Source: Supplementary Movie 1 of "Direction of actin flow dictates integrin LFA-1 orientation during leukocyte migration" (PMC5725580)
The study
The authors use fluorescence microscopy of living Jurkat T cells (a human T lymphocyte line) to examine how LFA-1, a cell surface adhesion receptor, relates to actin movement inside the cell. ICAM-1 is the ligand of LFA-1.

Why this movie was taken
It is part of the description of actin movement on different coated surfaces; here the glass carries ICAM-1 (10 µg/ml). Left: actin labelled with lifeact-mNeonGreen, shown in grey, filmed by structured illumination microscopy (super-resolution). Right: optical flow vector map computed from the same cell. Vector colour gives direction, read on the colour wheel from its centre to its edge (blue up, yellow down, red left, green right); vector length gives speed. No speed scale is printed in the movie. One frame per about 1.3 s, 20 frames, so about 25 s if none were dropped; no clock is shown. Scale bar 5 µm.

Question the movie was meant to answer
In which direction and how fast does actin move in a T cell on ICAM-1, particularly near the cell edge?

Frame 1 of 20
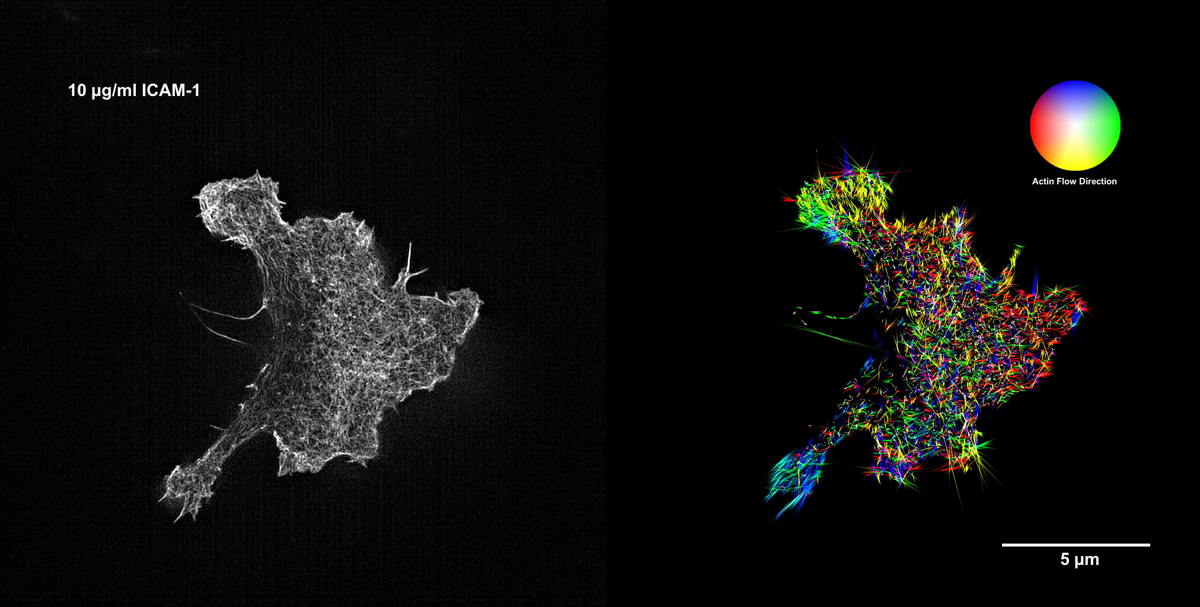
The system is the cortical actin of a Jurkat T cell gripping ICAM-1 through LFA-1. In migrating cells generally, Arp2/3 and formins assemble filaments at the edge, while membrane resistance and myosin II drive the network rearward. LFA-1, coupled to actin through talin, can act as a clutch: when it is bound to immobile ICAM-1, actin's pull becomes traction on the glass, and that force is thought to help keep the integrin active. The experiment asks which way, and how fast, actin slides over this ligand; lifeact shows filaments, not LFA-1 itself.

The cell is already spread and multipolar. A fine mesh fills its body, while two narrow-necked lobes flank a concave margin where filaments run in parallel, probably under tension. Thin fibres leave this margin, perhaps retraction fibres, and short spikes stud the lobe rims.

The flow map indicates retrograde movement at most edges: vectors in the rounded lobe converge inward from its rim, those in the slender foot point toward the body, and those in the broad opposite lobe point back from its tip. Central vectors are short and mixed, so actin there lacks a common direction. Some edge stretches are also mixed, and whether any lobe is advancing cannot yet be judged.

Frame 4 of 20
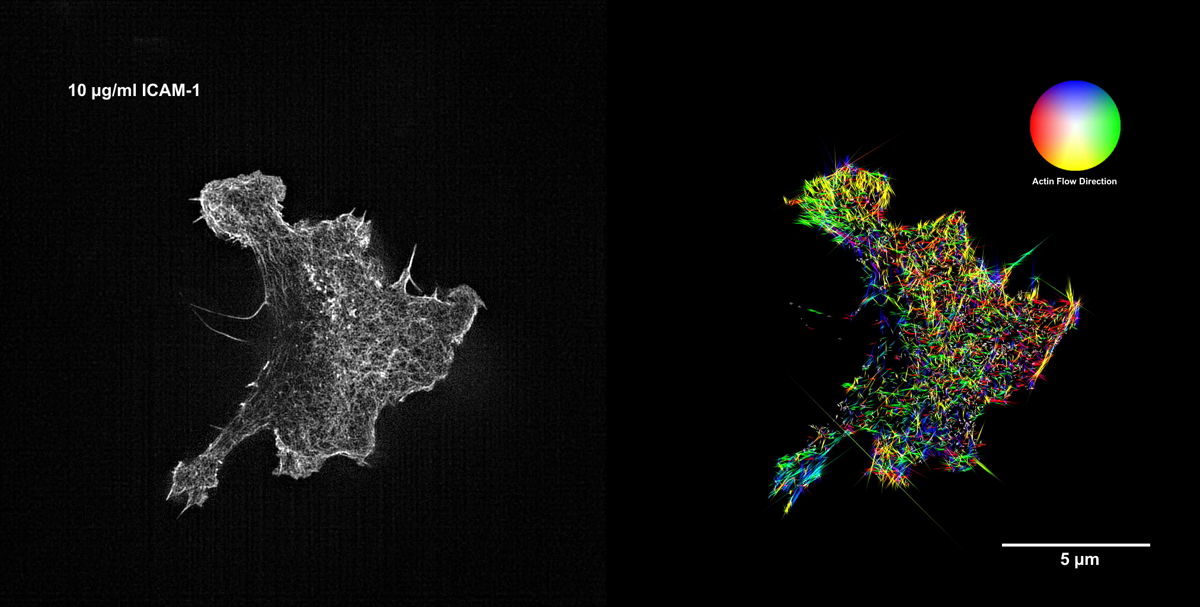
Actin is condensing into new foci inside the cell body while the edges keep treadmilling inward. Over about 4 s, bright puncta appear in the mesh behind the concave margin: a few at first, then a loose cluster beneath the neck of the rounded lobe. Building up in place this fast suggests local assembly, perhaps Arp2/3-driven foci like those described in T cells at activating contacts. Small invaginations or podosome-like protrusions are alternatives, and lifeact alone cannot separate them. Vectors near the puncta need caution, since optical flow can read brightening as movement.

The rounded lobe barely changes its outline although its vectors still converge inward from the rim, so assembly there probably roughly balances retrograde flow. The slender foot behaves differently: its tip draws back by a few tenths of a micrometre, in the direction of its vectors, so some of its inward flow reflects withdrawal of the whole foot, possibly myosin-driven. The concave margin and its fibres hold, consistent with sustained tension.

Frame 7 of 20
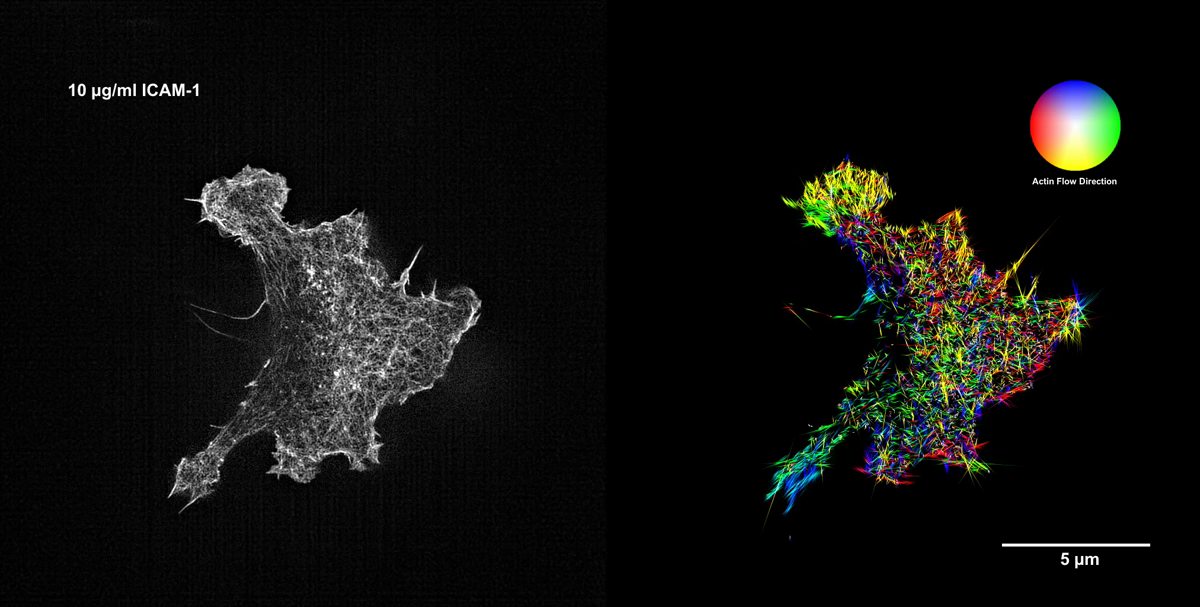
The rounded lobe is now growing while its actin still slides inward, so assembly at its upper rim outpaces retrograde flow. This rim gains about 0.25 µm in about 4 s although filaments behind it move back at roughly 0.01 µm/s; the lobe's outer flank keeps its outline.

The actin foci are turning over. Puncta in mid-body fade and those beneath the lobe's neck are past their peak though still bright, while others brighten deeper in the body. Trackable actin between them hardly drifts, so filaments are probably assembling and dismantling locally rather than being carried along. That favours dynamic Arp2/3-type foci over stable podosome-like structures, though lifeact cannot settle it.

The slender foot gives up a further 0.1 to 0.2 µm, about as fast as its actin moves bodyward, so those vectors mainly report withdrawal of the whole foot, perhaps pulled by myosin II against remaining adhesion.

The broad lobe loses its pointed corner and its bright rim drifts back at about 0.02 µm/s. The flow map already draws a spike and outward vectors at this tip where the actin image shows none; map and image are probably not synchronous, so brief vector changes should not be paired with this frame.

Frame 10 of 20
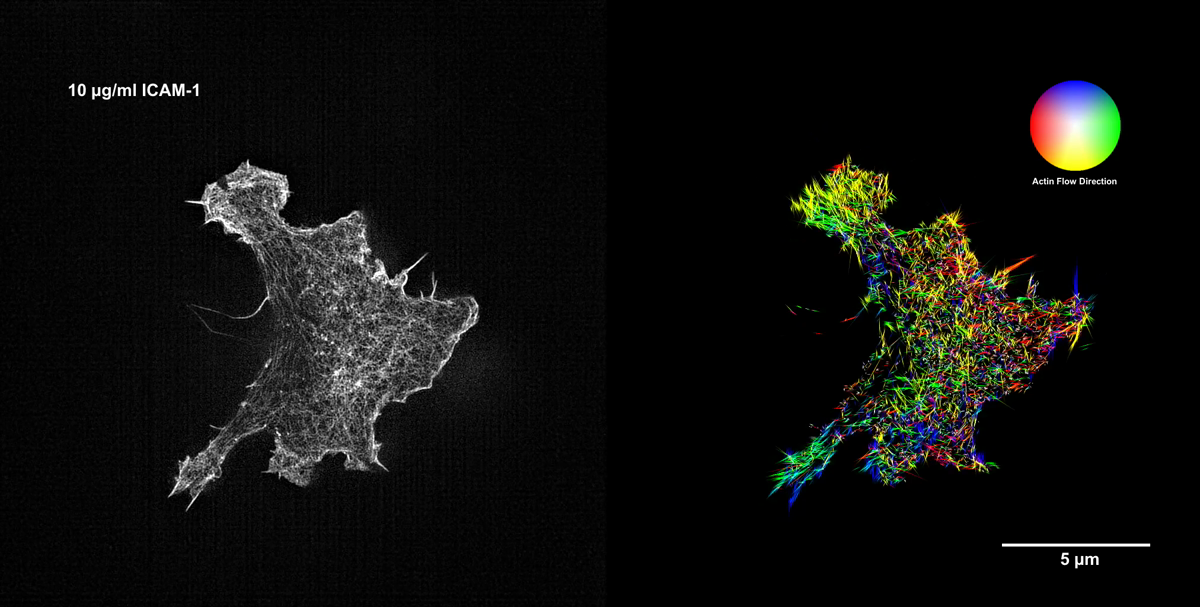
The cell keeps moving its edge actin inward while the burst of foci in its body subsides. Over about 4 s the puncta beneath the rounded lobe's neck fade into a more even mesh, with some left deeper in the body. They go without a coherent stream, which fits local disassembly, although filaments leaving the focal plane could look similar.

The rounded lobe adds about 0.1 µm at its upper rim early in this interval and then stops, so assembly there has come into balance with an inward flow of about 0.015 µm/s. A small actin-poor gap now shows at the rim between this part and the outer flank; the network may have thinned there or a vesicle may exclude it.

The slender foot nearly holds its tip while actin behind moves bodyward at about 0.03 µm/s, so its flow now reflects more than withdrawal and continued assembly at the tip probably feeds it.

The broad lobe draws in its upper corner by 0.1 to 0.2 µm, and a second band of filaments lies along its rim. Next to the lateral spike, a thin part of the margin gathers into bright clumps, perhaps a fold of the edge. The bulge beside the slender foot extends by about 0.1 µm. The spike tilts and its neighbour lengthens, so these protrusions are still being remodelled.

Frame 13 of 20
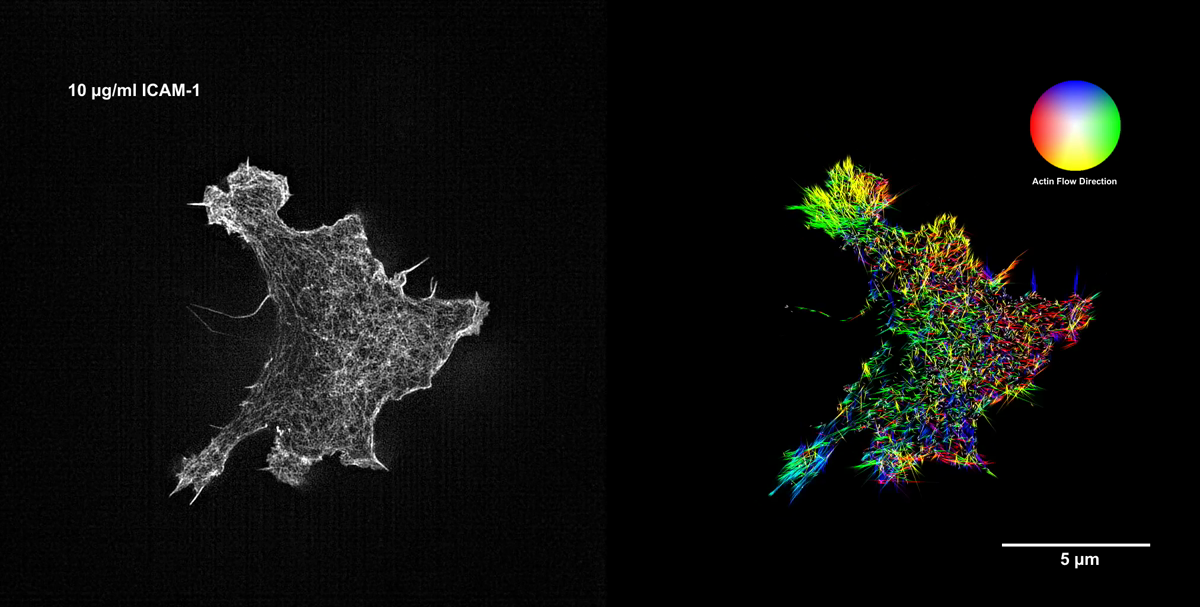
The broad lobe is now protruding by building new actin in front of an almost stationary network. A thin, ragged fringe reaches about 0.3 µm beyond the former bright rim, nearly all of it in the last two frames, while trackable actin in the lobe slides by only about 0.005 µm/s or less. The old network is therefore not being pushed forward; fresh Arp2/3-branched actin could build the fringe, with LFA-1 on ICAM-1 perhaps providing grip. The map shows mainly bodyward vectors at this tip, but it seems to run ahead of the image, so they may not belong to this moment.

In the rounded lobe, the upper rim has stopped advancing and the outer flank draws back about 0.1 µm, at the pace of its own inward flow of about 0.025 µm/s. The actin-poor gap now opens as a notch in the rim, suggesting local loss of edge network rather than an enclosed vesicle.

The slender foot is withdrawing again: its tip loses about 0.2 µm as its actin moves bodyward at about 0.04 µm/s. The bulge beside it extends by up to about 0.1 µm. In the body few foci remain, and filaments along the concave margin lean slightly inward.

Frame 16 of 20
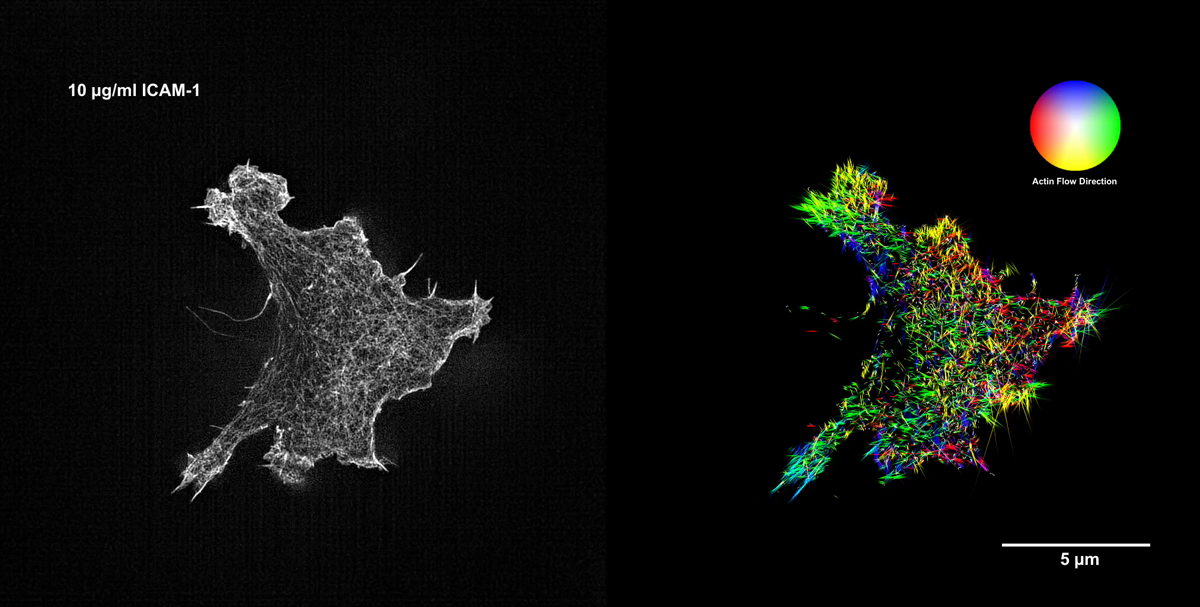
The broad lobe has nearly finished its burst of protrusion: the fringe gains only about 0.05 µm, while a spike rises from the tip and the rim becomes more jagged. Actin behind it barely moves back, so assembly has slowed without strong retrograde flow replacing it. Vectors at the outermost rim and along the lobe's lower flank turn outward on the map, yet the flank's outline has not advanced. Because the map seems to run seconds ahead of the image, these vectors cannot be taken as movement at this moment.

The concave margin begins to bow inward, by about 0.1 µm. Filaments along its middle shift mainly into the body, at about 0.01 to 0.02 µm/s, and only slowly toward the rounded lobe's neck. Such movement would suit tension or local myosin II contraction, which is not labelled here.

In the rounded lobe the upper rim holds, but the outer flank beside the notch retreats by about 0.15 µm as its actin flows inward. The notch therefore partly divides the lobe into a held part and a withdrawing part.

The slender foot's tip yields about 0.1 µm at roughly the pace of its bodyward flow, so adhesion there slows rather than stops the withdrawal.

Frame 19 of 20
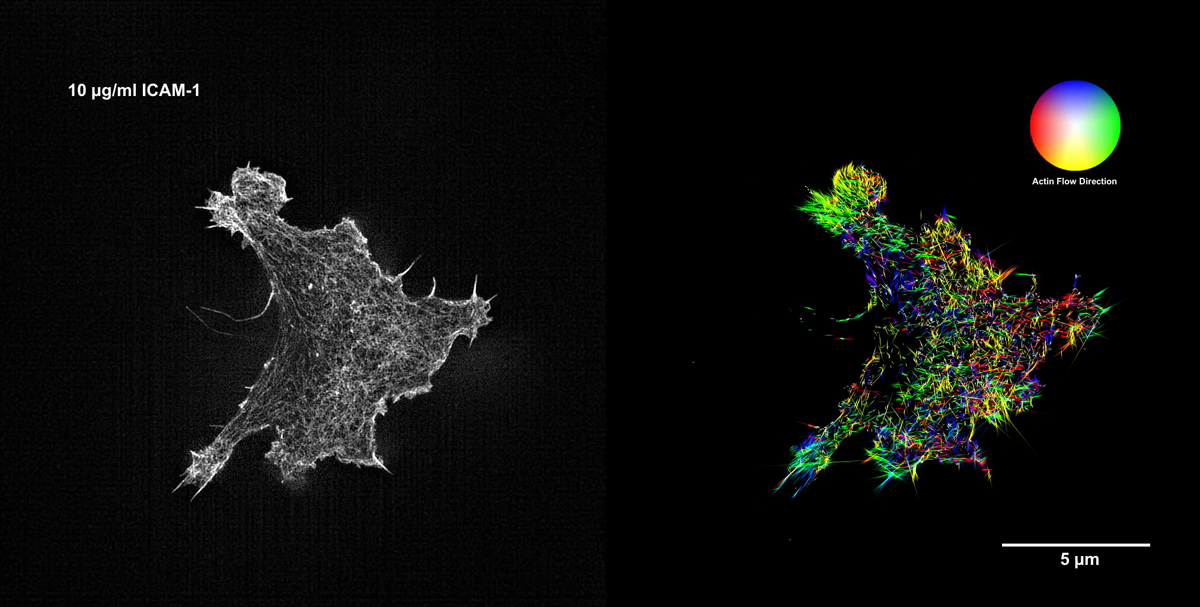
The cell shifts its protrusive activity from the broad lobe's tip to its lower flank. The tip gains nothing, while the flank brightens and then carries a ragged fringe 0.1 to 0.2 µm out, with a second tuft just beyond its inner end. Growing in place in front of an otherwise still margin, this fringe is best explained by new actin assembly.

The bulge beside the slender foot does the opposite: its actin dims and its sharp margin recedes by about 0.1 µm, leaving a faint haze. That fits loss of its network or lifting off the glass as much as simple retraction.

The rounded lobe is now withdrawing along its outer flank, by about 0.1 µm and up to about 0.3 µm beside the notch, as actin there flows inward at about 0.03 µm/s. Its top slips in by less than 0.1 µm, so disassembly or pull now slightly exceeds assembly there too.

The slender foot keeps sending actin bodyward at about 0.04 to 0.06 µm/s although its tip gives up little ground. Filaments along the concave margin drift mostly into the body, so a convergence on the lobe's neck remains unproven. A few compact actin foci reappear in the body, suggesting recurring local assembly.

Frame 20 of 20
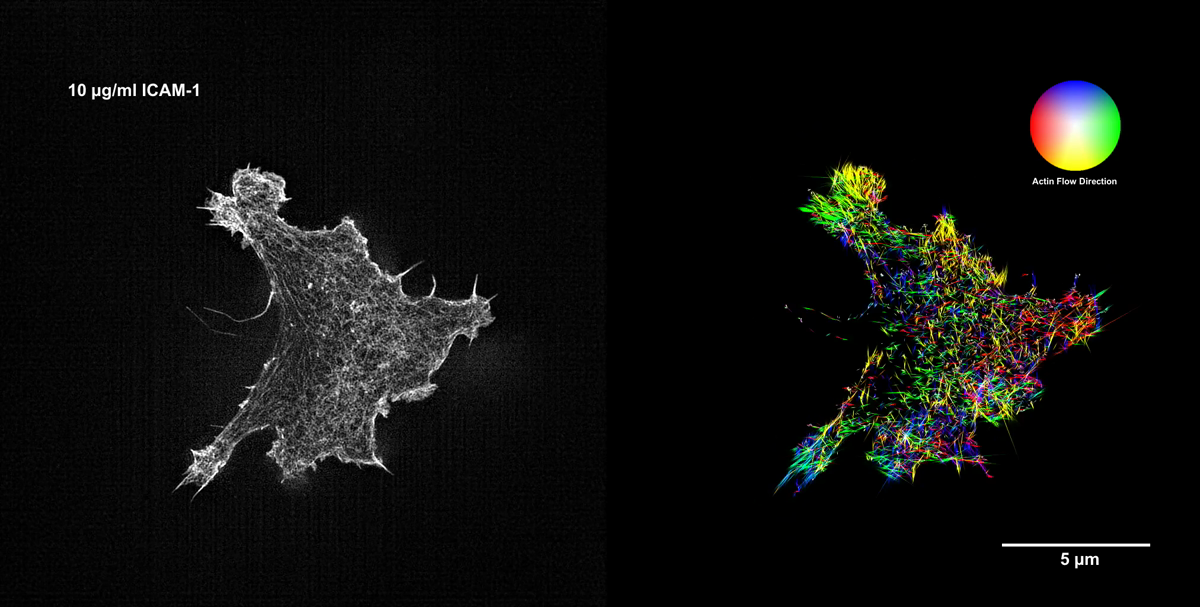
The cell ends the movie protruding along the broad lobe's lower flank while it still moves actin inward at most other edges. In this last ~1.3 s the flank's fringe thickens by about 0.2 µm into a broad bright band, as fast as the earlier advance at the tip, so assembly there is still accelerating. One interval cannot show whether the new network will then be drawn inward. The map's mixed vectors along this flank do not settle it, because it seems to run ahead of the image.

Elsewhere the outline changes little. The rounded lobe's rim flow still runs inward toward its neck, the slender foot still sends actin bodyward, and the broad lobe's tip stays where it was.

Overall, actin on ICAM-1 flows rearward at most edges. The scale bar and frame interval let filament patterns be followed directly: about 0.03 to 0.07 µm/s in the foot, much of it withdrawal of the foot itself, 0.01 to 0.03 µm/s in the rounded lobe, about 0.005 µm/s in the broad lobe, and almost nothing in the central body. Whether LFA-1's clutch role sets these speeds needs comparison with other surfaces.

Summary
A T cell on ICAM-1 assembles actin at its edges while the network slides rearward. Elsewhere, myosin II helps drive this flow, and talin-linked LFA-1 can turn it into traction; neither is labelled here.

This cell stayed spread for about 25 s, with inward flow in most lobes, but its edges fared differently. The slender foot withdrew about 0.9 µm in steps, nearly pausing at 8 to 12 s. The rounded lobe's upper rim advanced about 0.45 µm by about 10 s and then held; its outer flank later drew back 0.3 to 0.6 µm, and a notch opened between the two. The broad lobe's tip advanced about 0.35 µm, mostly at 13 to 17 s, then stalled. Its lower flank built a fringe of about 0.3 µm in the last 3 to 4 s. A bulge beside the foot extended about 0.35 µm, then faded. Actin foci appeared in the body by about 4 s, shifted by 8 s, were fewer by 12 s, and a few returned by 23 s.

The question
Direction is clear: near most edges actin moves toward the cell interior. The foot, the rounded lobe and the broad lobe behind its tip show this on the map, and filament patterns in the actin image confirm it. The body lacks a common direction.

Speed cannot be read from the vectors without their scale, but following actin patterns in the image gives estimates: about 0.03 to 0.07 µm/s in the foot, 0.01 to 0.03 µm/s in the rounded lobe, about 0.005 µm/s behind the broad lobe's tip, and 0.003 µm/s or less in the central body. The foot's overall withdrawal, about 0.04 µm/s, accounts for most of its flow. Slow flow agrees with kymographs of Jurkat cells on ICAM-1, about 0.017 µm/s, against about 0.2 µm/s on anti-CD43 (PMC5062559). One companion cell on anti-CD43 did not show so large a difference when followed in the same way, though its movement reached deeper into the cell; single cells cannot establish an ICAM-1 effect.

The map appears to run 4 to 5 frames, about 5 to 6 s, ahead of the actin image in this movie. Steady directions are unaffected, but brief vector changes should not be paired with the image beside them.

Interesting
First, actin foci come and go within seconds without a matching stream. They could be Arp2/3-driven sites, endocytic events or small protrusions. T cells stimulated through their antigen receptor make foci that need Arp2/3 but not myosin II (PMC4355629); no such stimulus was added to this coating. I am fairly confident they are transient, but unsure of their identity. Test with CK-666 and simultaneous imaging of Arp2/3, clathrin and membrane.

Second, new fringes arise in seconds in front of a network that is not itself moving forward, at the broad lobe's tip and then its lower flank. Outward vectors seem to precede both, but that lead matches the offset of the map, so it is no evidence for assembly in a thin veil before the outline moves. Recompute flow with verified frame alignment, add a membrane marker, and compare many protrusions.

Third, similar inward flow accompanies different edge behaviour. The rounded lobe's upper rim advances against its flow, whereas its outer flank and the foot withdraw at about the speed of theirs. Local assembly and adhesion may set the outcome. The contrast is clear, its cause a guess. Test by imaging active LFA-1 or talin with traction force, then inhibiting LFA-1 or myosin II; blebbistatin needs care because blue light inactivates it.

